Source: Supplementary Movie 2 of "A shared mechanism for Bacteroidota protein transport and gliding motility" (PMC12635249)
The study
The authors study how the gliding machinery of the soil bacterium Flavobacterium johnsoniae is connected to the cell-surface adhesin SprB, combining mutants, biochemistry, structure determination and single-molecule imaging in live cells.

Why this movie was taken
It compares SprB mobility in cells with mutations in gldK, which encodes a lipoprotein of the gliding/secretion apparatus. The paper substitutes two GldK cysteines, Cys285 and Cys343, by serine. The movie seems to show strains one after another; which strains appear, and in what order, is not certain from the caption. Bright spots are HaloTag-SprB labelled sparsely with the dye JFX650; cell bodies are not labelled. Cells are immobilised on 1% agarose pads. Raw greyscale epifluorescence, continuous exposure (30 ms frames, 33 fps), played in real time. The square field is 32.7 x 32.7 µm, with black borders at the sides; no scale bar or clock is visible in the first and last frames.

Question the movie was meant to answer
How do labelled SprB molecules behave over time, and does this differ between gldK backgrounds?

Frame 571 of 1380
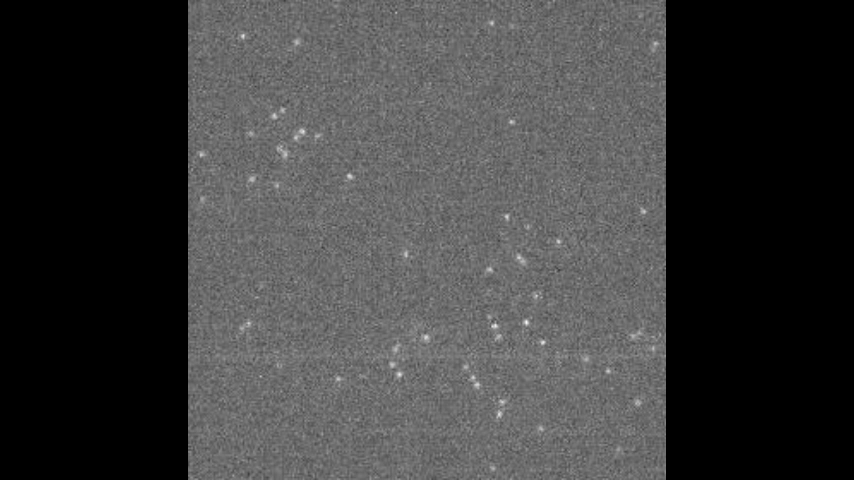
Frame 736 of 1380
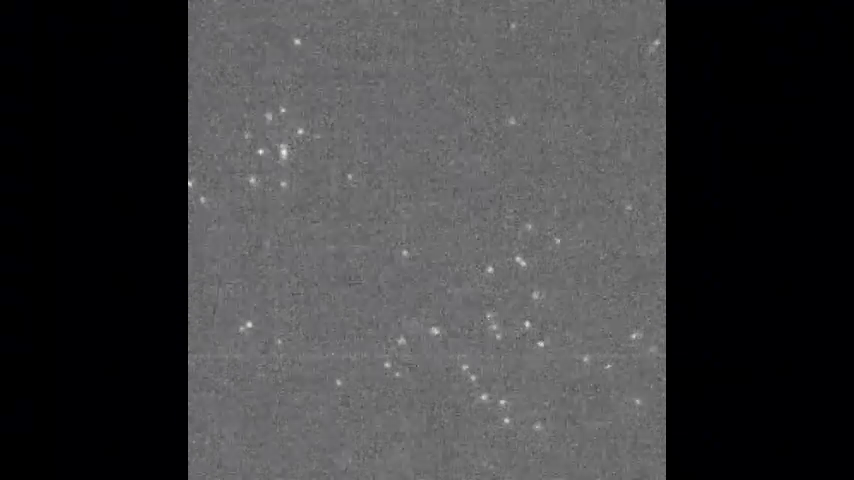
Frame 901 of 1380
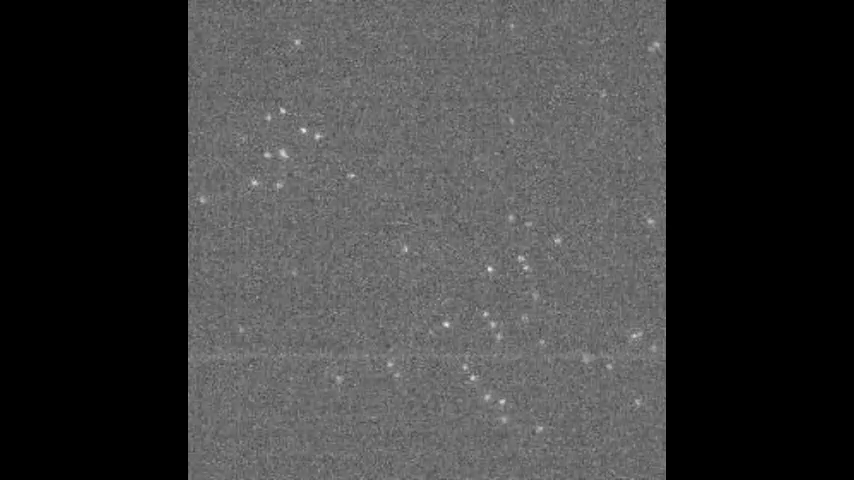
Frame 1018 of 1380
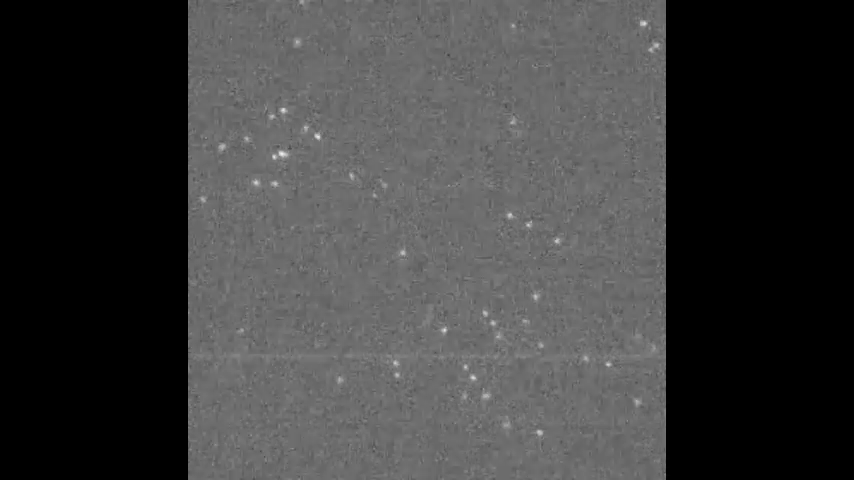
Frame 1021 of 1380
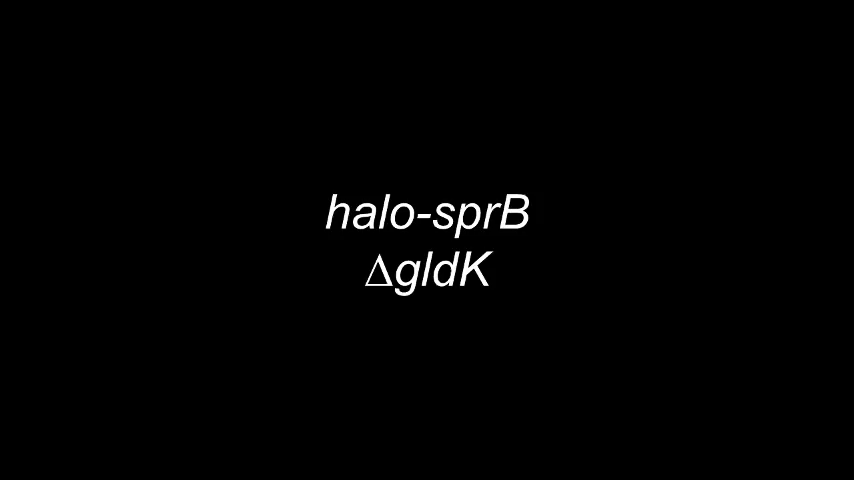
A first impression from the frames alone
One cysteine change holds SprB more firmly than removing all of GldK. Seen: most labelled SprB in C343S stays within a fraction of a micrometre for over 13 s and files keep their spacing, while most SprB in ΔgldK wanders and reverses over about 1-2 µm. Established: gldK mutants are reported nonmotile and SprB-secretion deficient. A simple loss-of-function allele should resemble the deletion, but this one does not. Inference: GldK lacking the Cys343 thiol may assemble into a complex that still captures SprB but cannot drive it. The alternative is that the two strains hold SprB in different places, surface versus periplasm, so their mobilities are not directly comparable.

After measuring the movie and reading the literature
Mutant adhesin sits still; deletion leaves it inside
In one filmed field per strain, changing one cysteine in GldK left 46 of 59 tracked gliding adhesins almost motionless, whereas removing GldK left only 16 of 65 still; the paper's own protein tests offer the likely reason, that the first strain still sends some adhesin to the cell surface and the second keeps it inside.

What is missing comes first. The movie has one field per strain and no cell outlines, and nothing in it says whether a given SprB molecule lies on the surface or in the periplasm. Counts below are tracks, or spatial groups standing in for cells.

F. johnsoniae glides by carrying the adhesin SprB along a helical track. The first reader saw that one cysteine change in GldK leaves SprB stiller than deleting GldK. That is there: 46 of 59 C343S tracks are still, against 16 of 65 in ΔgldK; restricted to tracks with neighbours, 29 of 40 against 14 of 51; by group, 12 of 13 against 3 of 15. ΔgldK motion is diffusive, and directed runs, found in 80 of 191 C285S tracks, occur in 0 of 71 C343S tracks. Drift and brightness do not produce the difference. Dye off cells may add to it: C285S has 25 fixed sites, C343S 38, and 17 of 19 isolated C343S tracks are still.

The cause is addressed by the source paper. Protease reaches part of the SprB in C343S but none in ΔgldK without detergent, and C343S GldK is made but forms no adduct with SprF. The authors say that most C343S adhesins are close to stationary over a fast periplasmic background, and they draw trajectories of all these strains in Fig 3e. The two strains thus probably show SprB mostly in different compartments, so their mobilities do not measure how firmly GldK holds it. This was the first reader's stated alternative; I give it about 75%, since compartments were measured on blots and not on these spots.

Several measurements limit that account. Stillness is similar in two sprF mutants that cannot link to GldK (57 of 72 and 64 of 84), but also in C324A, which keeps some link (39 of 57). C343S lacks the directed runs seen in C326A (10 of 111), so the strains are not shown to be equal. ΔsprF and ΔporG, which do not export SprB, still contain 53 of 111 and 50 of 109 still tracks. The point-mutant versus deletion contrast appears for sprF but not for porG.

Capture without drive, the first reader's preferred mechanism, is untested: deleting GldK also stops export, so it cannot show whether GldK holds exported SprB. Residual track contact, a crowded membrane and sticking to agarose all remain open.

Nearest paper: the source itself. PMC8986121 separates secretion from SprB motion with GldL mutations. What is left here is only a count for a contrast already described.

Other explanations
1) Altered GldK captures SprB but cannot drive it: about 12%. For: GldK is present; C343S showed no directed run in 71 tracks. Against: sprF mutants, with unmutated GldK, are similarly still. But capture by a GldK-containing track could occur in those strains too, so this only argues against a special property of the altered GldK. The deciding test, removing GldK from exported SprB, is not available: deletion also stops export.
2) Fixed C343S spots are dye or debris off cells: about 8% as the main cause, likely a contributor. For: 25 fixed sites in C285S; 17 of 19 isolated C343S tracks still. Against: 29 of 40 grouped tracks are also still, and 12 of 13 groups. Grouping is not proof of lying on a cell.
3) Imaging artefact (brightness, bleaching, drift): under 5%. Dim ΔgldK tracks still move; drift is negligible. Field-to-field variation cannot be measured from one field.
4) Exported SprB sticks to the agarose: compatible with the compartment explanation, untested.

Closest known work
Nearest: PMC12635249, the source (opened): same strains, trajectories, export assay and the same account. Only left over: pooled counts from one field per strain. PMC8986121 (opened, passages): the nearest other paper; cites Nakane for SprB halting with CCCP and reports GldL residues with distinct roles in SprB secretion and motion. Same: export and movement are separable. Differs: no gldK cysteine alleles seen in those passages. PMC9870892 and PMC12239597 (not opened, abstract openings only): SprB motion on rails, and rotational direction control; no matching result seen.

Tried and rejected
Rejected as the cause: drift (at most 0.02 µm in C343S), brightness (dim ΔgldK tracks move), saturation (at most 0.06% of pixels). Not rejected: a contribution from dye off cells. Dropped: my earlier statement that stillness tracks loss of the SprF-GldK link, because C324A, which keeps some link, is equally still; and my statement that C343S is indistinguishable from sprF mutants, because the directed-run counts differ (0 of 71 v 10 of 111 in C326A). Bleaching was not used as a marker of location, since ΔporG does not bleach like the other deletions.

